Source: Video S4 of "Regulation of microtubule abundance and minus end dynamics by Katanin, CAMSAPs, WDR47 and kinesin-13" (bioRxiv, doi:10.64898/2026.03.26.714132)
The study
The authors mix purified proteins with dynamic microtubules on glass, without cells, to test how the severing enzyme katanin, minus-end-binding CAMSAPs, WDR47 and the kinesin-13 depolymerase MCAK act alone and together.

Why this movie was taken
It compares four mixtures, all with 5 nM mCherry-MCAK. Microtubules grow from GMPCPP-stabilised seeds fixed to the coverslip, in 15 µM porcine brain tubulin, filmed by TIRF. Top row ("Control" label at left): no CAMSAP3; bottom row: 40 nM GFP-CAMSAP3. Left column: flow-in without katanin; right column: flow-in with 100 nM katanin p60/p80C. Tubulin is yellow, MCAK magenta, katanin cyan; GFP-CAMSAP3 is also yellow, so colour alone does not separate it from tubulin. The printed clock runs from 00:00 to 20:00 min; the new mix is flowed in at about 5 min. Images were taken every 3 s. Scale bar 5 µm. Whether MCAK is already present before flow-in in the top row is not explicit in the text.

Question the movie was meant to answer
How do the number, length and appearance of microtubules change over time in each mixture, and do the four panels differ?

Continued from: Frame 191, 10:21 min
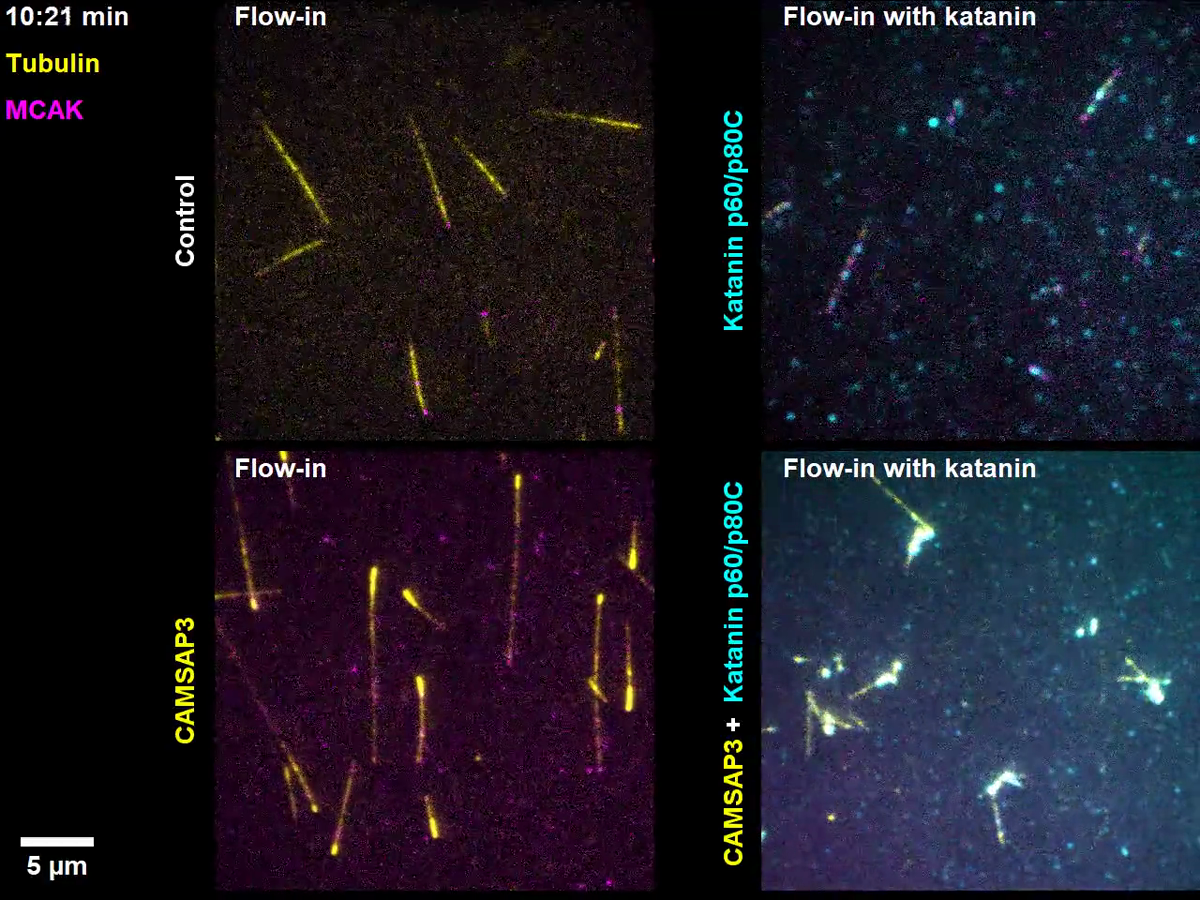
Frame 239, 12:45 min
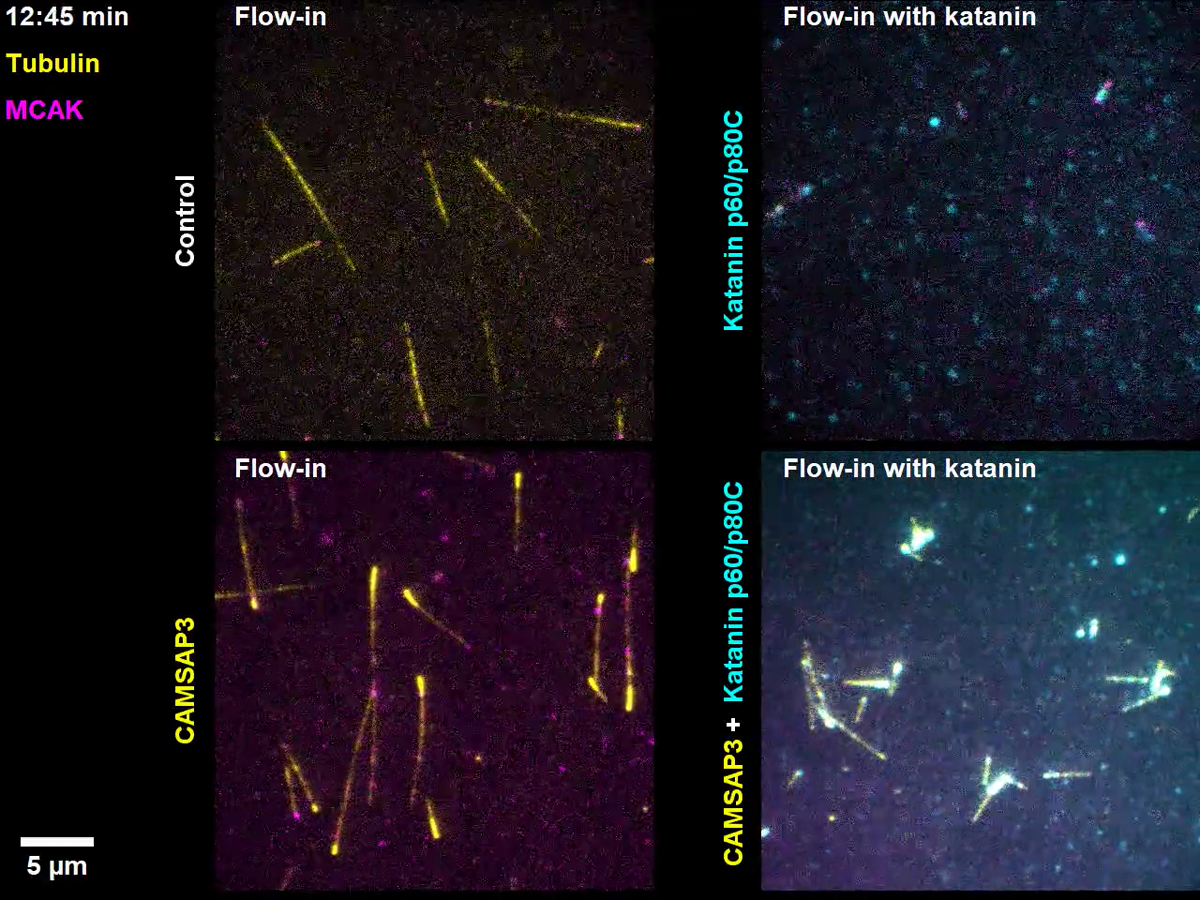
Without CAMSAP3, katanin-treated microtubules are now being lost faster than they recover. One of nearly 7 µm disappears between 10:21 and 10:45, and two shorter ones are lost later, one after growing and then dwindling to a spot. Another reaches about 7 µm, then collapses to under 2 µm by 12:45; its bright stretch, probably the seed, also begins to retreat from the opposite, MCAK-marked end, by about 0.5 µm. Growth therefore continues, but surviving pieces are few and short. Katanin damage probably exposes ends that MCAK depolymerises; detachment could add to the loss.

With CAMSAP3, katanin-treated microtubules are cut with mixed outcomes. The lower cluster's downward arm breaks at its base at 11:27, and the freed piece is gone by 11:48. Its sideways arm breaks at 12:15, leaving a gap of about 1 µm, and this piece, which stays in place and so was not simply sliding, survives. The upper cap loses its extension of about 5 µm, while filaments in the left and right clusters lengthen, so loss and regrowth run together around persistent caps.

Katanin-free microtubules still pair collapses with regrowth: two control filaments gain over 3 µm, and one with CAMSAP3 about 5 µm.

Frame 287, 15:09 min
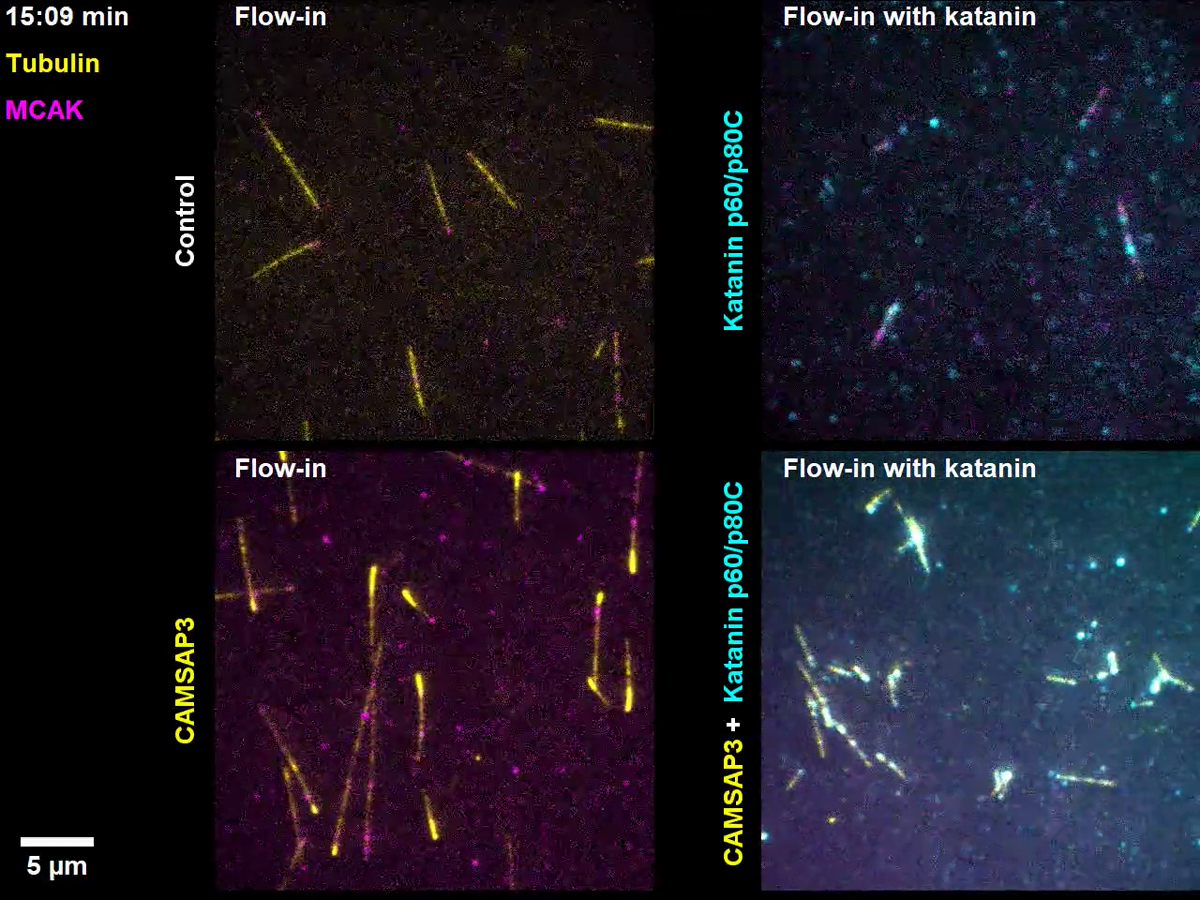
The katanin-only microtubules partly recover, so the net loss I described at 12:45 was not a one-way decline. One remnant grows from about 1 to 5 µm, and a new filament reaches about 3 µm, both carrying MCAK and katanin. Recovery is fragile, though: one filament is reduced to an MCAK spot by 14:21, and another reaches about 6 µm by 14:45 and is gone by 15:09. The retreating seed loses a further 0.7 µm or so from its MCAK-marked end. Without CAMSAP3, tubulin addition continues but cannot preserve the pieces for long.

With CAMSAP3 and katanin, the population keeps spreading as short filaments. A long filament in the left group breaks at 14:12, and the outer piece stays beside it, slightly offset, through 15:09, as expected if severing leaves a stable fragment. The filament separated earlier ends about 1 µm longer, after growing further and then losing part of the gain, while its parent cluster shrinks. A piece that appears beside the upper cap by 13:57 lengthens, though landing or nucleation could explain that one.

Katanin-free microtubules still cycle: two control filaments lose roughly 7 and 9 µm and one CAMSAP3-capped filament about 6 µm, yet seeds and caps persist and others grow.

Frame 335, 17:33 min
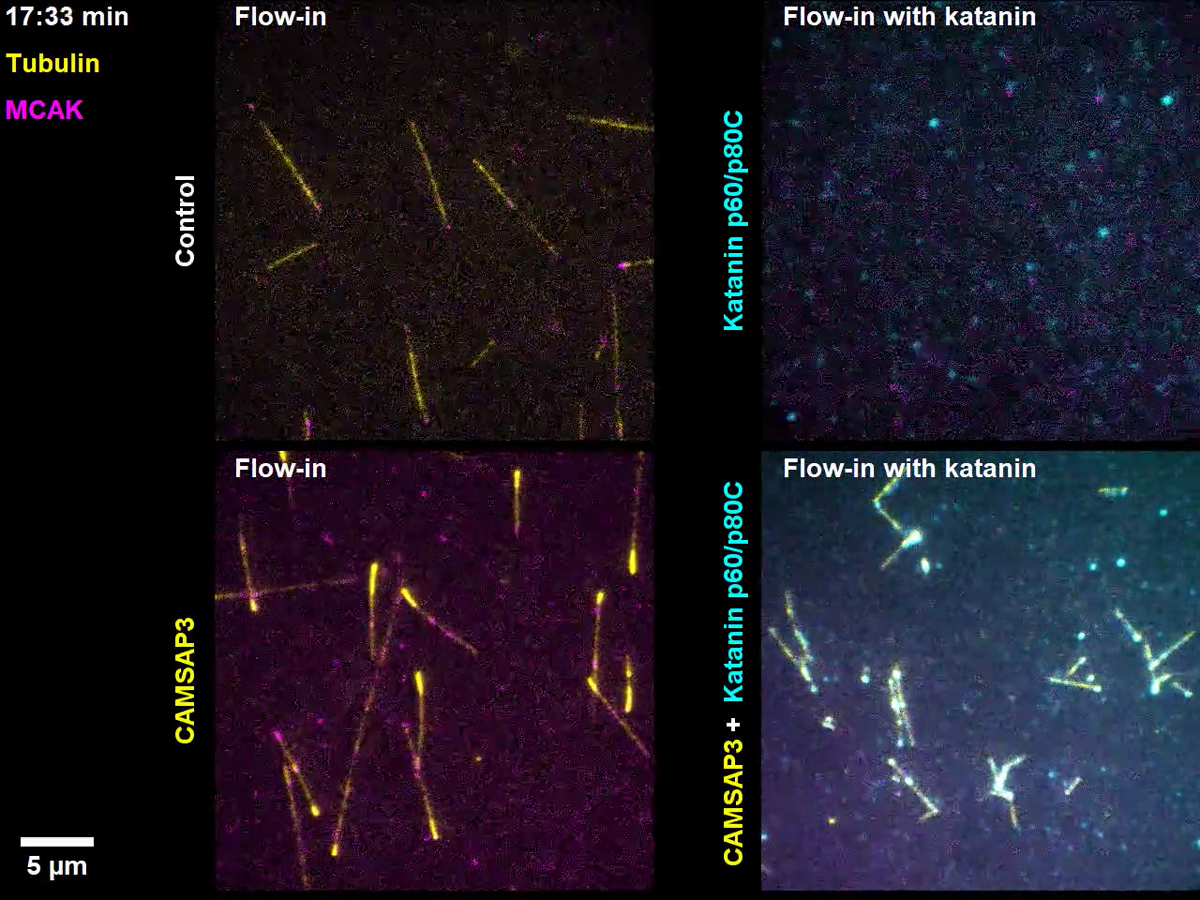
Without CAMSAP3, katanin-treated microtubules are now eliminated from the field, so the recovery I noted at 15:09 was only transient. Three of the main filaments vanish or shrink to spots by 15:57 while the last grows from about 6 to 8 µm, but it too has collapsed by 16:21. One final stub of about 1 µm is the seed that had been retreating; it keeps MCAK on it as it fades and is gone by 17:33. That seed was therefore eroded in place rather than released, which removes the template for growth; others may have detached. Katanin damage combined with MCAK depolymerisation fits, but this movie cannot separate their contributions.

CAMSAP3 instead sustains the katanin-treated population through turnover. In the left group, a stretch of filament breaks loose near 15:18 and swings aside as a separate piece. A 4 µm filament near the lower cluster is lost, yet that cluster grows new arms, the upper cap extends a sideways branch, and separate pieces appear and lengthen. Stabilised severing fragments probably act as new templates, though capture or nucleation remains possible.

Katanin-free microtubules persist: two control filaments gain about 3-4 µm, and two CAMSAP3-capped extensions gain 4-5 µm while one long extension is lost.

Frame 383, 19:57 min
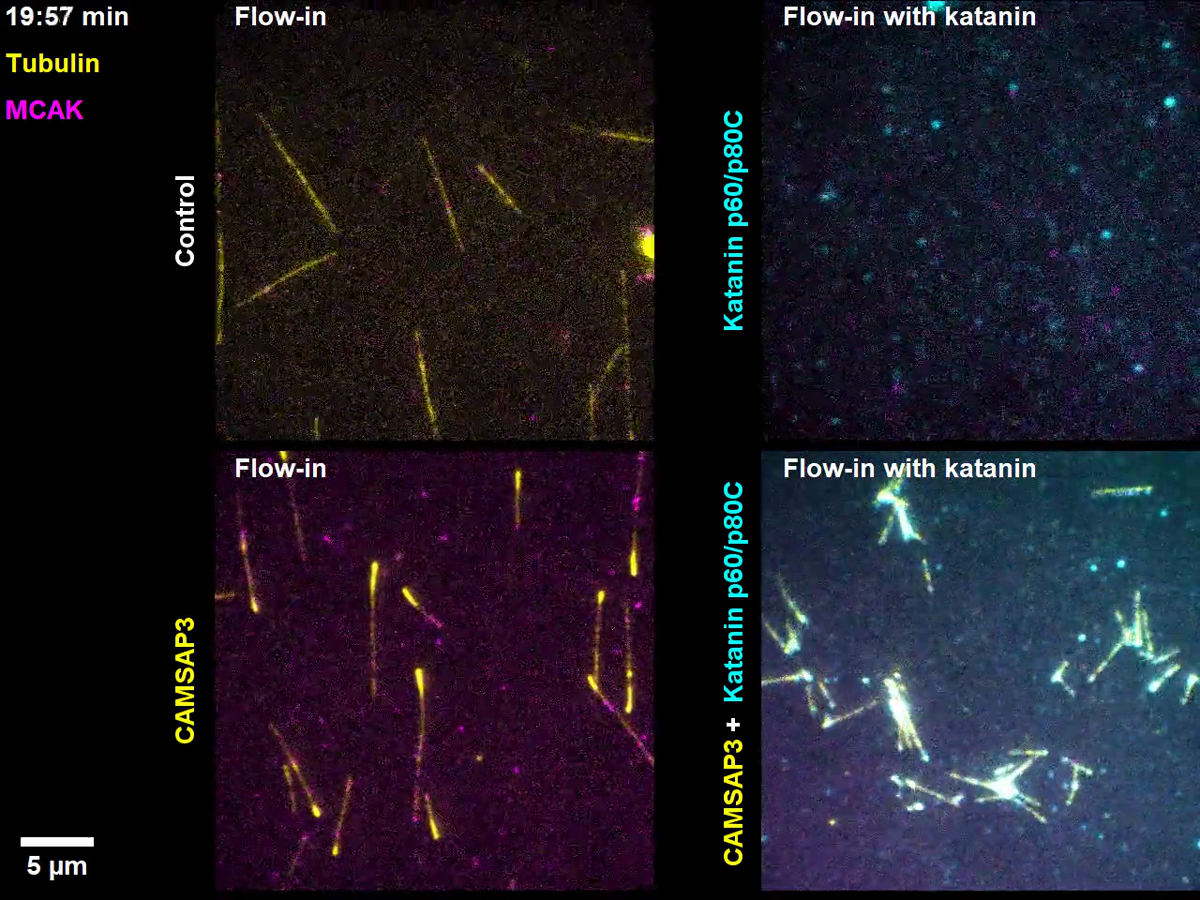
CAMSAP3 and katanin now turn most surviving microtubule clusters into crowded, branching arrays, as short pieces accumulate and grow. The lower cluster spreads into a star of arms, the central bundle thickens, and in the right group filaments break into several pieces between 18:09 and 18:18, most of which remain. The lower cluster's downward arm is also cut, at 18:42. An isolated filament lengthens from about 2 to 4 µm, so pieces away from a cluster also survive. Katanin supplies new ends and CAMSAP3 probably preserves the minus-end side, making amplification self-reinforcing, though overlap hides many cuts. The gain is limited: total visible microtubule length is only about back to its level before flow-in, now divided among more, shorter filaments.

Without CAMSAP3, no microtubule has returned since 17:33, strengthening the case that the templates are gone.

Katanin-free populations still cycle: one control filament gains about 4 µm, while a CAMSAP3-capped one loses about 16 µm in roughly 40 s yet keeps its cap. MCAK's own contribution remains untested without an MCAK-free mixture.

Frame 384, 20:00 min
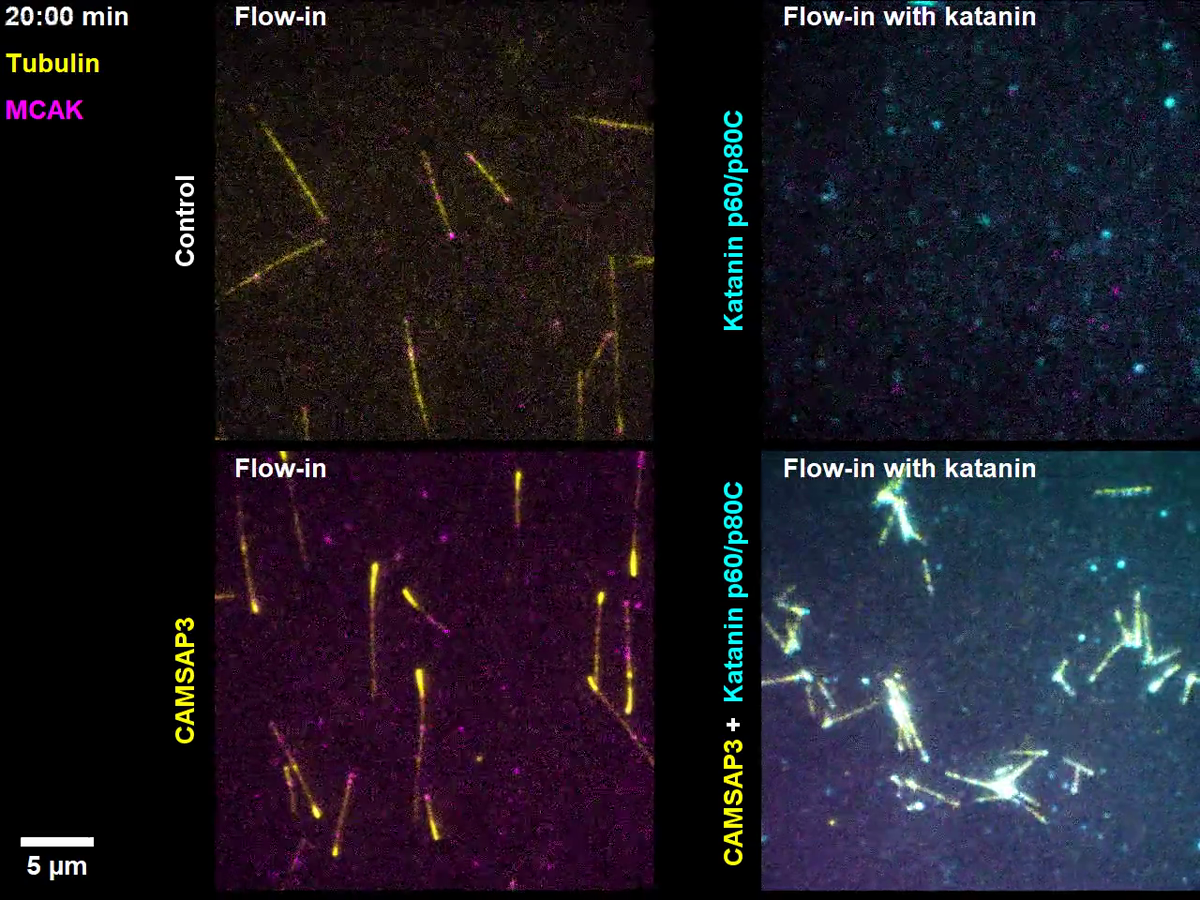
The population outcomes hold through these last 3 s: ordinary cycling without katanin, no filaments with katanin alone, and crowded short arrays with CAMSAP3 and katanin. Individual microtubules are still changing, however.

Two control filaments are caught mid-catastrophe. The central one loses about 2.5 µm from its growing extension and the one near the upper edge about 1 µm, both peeling back toward brighter, probably seed, stretches, while neighbours hold their length. MCAK brightens on the end of the central filament opposite the one collapsing. Brief binding there is likely, but it does not show that MCAK triggered the collapse, since such catastrophes were common throughout.

With CAMSAP3 and katanin, one filament of the left group folds sharply aside, as if a break or lost attachment had freed it; the other clusters hardly move.

Overall, CAMSAP3 converts katanin's effect from elimination to a limited amplification. Several cuts were seen directly and some of the pieces survived; that protected minus ends are what saved them remains an inference.

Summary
Tubulin adds to seeded microtubules until an end loses its GTP cap and collapses. From 00:00 to about 05:00, all four mixtures showed this cycle. CAMSAP3 marked one stable end of most filaments, presumably the minus end, while the opposite end grew and shrank.

Katanin reached the katanin-only mixture by 05:09 and concentrated on CAMSAP3 caps by 05:33. Without CAMSAP3, filaments shortened, partly recovered around 15:09, and had nearly all gone by 16:21; the last stub was lost by 17:33, with no return. That stub was a seed eaten back from an MCAK-marked end, so at least one template was eroded in place; others may have detached.

With CAMSAP3, long extensions collapsed by 07:33, one after a visible internal cut at 06:54. Short pieces then accumulated around surviving caps from 10:21 and formed branching arrays by 20:00. Further cuts were seen: early pieces often vanished, while some later ones persisted and grew. CAMSAP3 probably protects severed minus ends, making such fragments new templates. Katanin-free mixtures kept cycling throughout, and MCAK on growing ends did not prevent growth.

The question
The panels clearly differ. In control and CAMSAP3-only mixtures, number stays roughly steady while lengths fluctuate; CAMSAP3 adds persistent caps (00:00 to 20:00). Katanin alone leaves short, MCAK- and katanin-bearing remnants (10:21, 15:09), then no filaments (17:33, 20:00). CAMSAP3 with katanin replaces about ten mostly long filaments with more numerous, short, clustered ones (10:21, 15:09, 20:00). This amplification is limited: visible microtubule length falls to about a third by 07:57 and only returns to about its starting level by 20:00.

The movie answers the descriptive question clearly, for one field per mixture, and shows several cuts directly. The mechanism is answered partly: overlap prevents exact counts, some pieces land from solution, and no mixture here lacks MCAK. In companion movies without MCAK, microtubules survive 100 nM katanin alone to 20:00, and CAMSAP3 with 100 nM katanin builds a denser array. That implicates MCAK both in the destruction and in limiting the gain, although the fields and CAMSAP3 tag differ.

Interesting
1. Katanin loads heavily onto CAMSAP3 caps, yet many survive, though not all: one central cap present at 05:09 is absent by 10:21. Caps may recruit katanin while resisting or repairing its damage. I am confident of the enrichment, unsure of protection. A CAMSAP3 mutant unable to bind katanin would test this.

2. New filaments stay clustered and radiate from old caps. Severing contributes, since arms break at their bases and some freed pieces persist nearby (12:15, 14:12), and landing contributes, since pieces appear within 3 s (05:51, 06:39). CAMSAP-tubulin clusters can also nucleate asters, but that was shown with far more CAMSAP: CAMSAP2 above 250 nM and CAMSAP3 at 1 µM [PMC9239687], against 40 nM here. The shares are uncertain. Differently labelled tubulin added at flow-in would show whether pieces contain old lattice; omitting seeds would test nucleation.

3. MCAK appears along short katanin-treated filaments (10:21, 15:09), but mostly as end spots or sparse puncta in the control, and it marks the end from which one seed retreats by over 1 µm from about 12:00 to 16:50, while control seeds hold their length. Katanin damage might open even seed lattice to MCAK. The retreat is clear for one seed; the internal-binding idea has low confidence, because filaments are dim and display scaling may differ. Stabilised microtubules imaged with MCAK, with and without katanin at matched exposure, would test it.

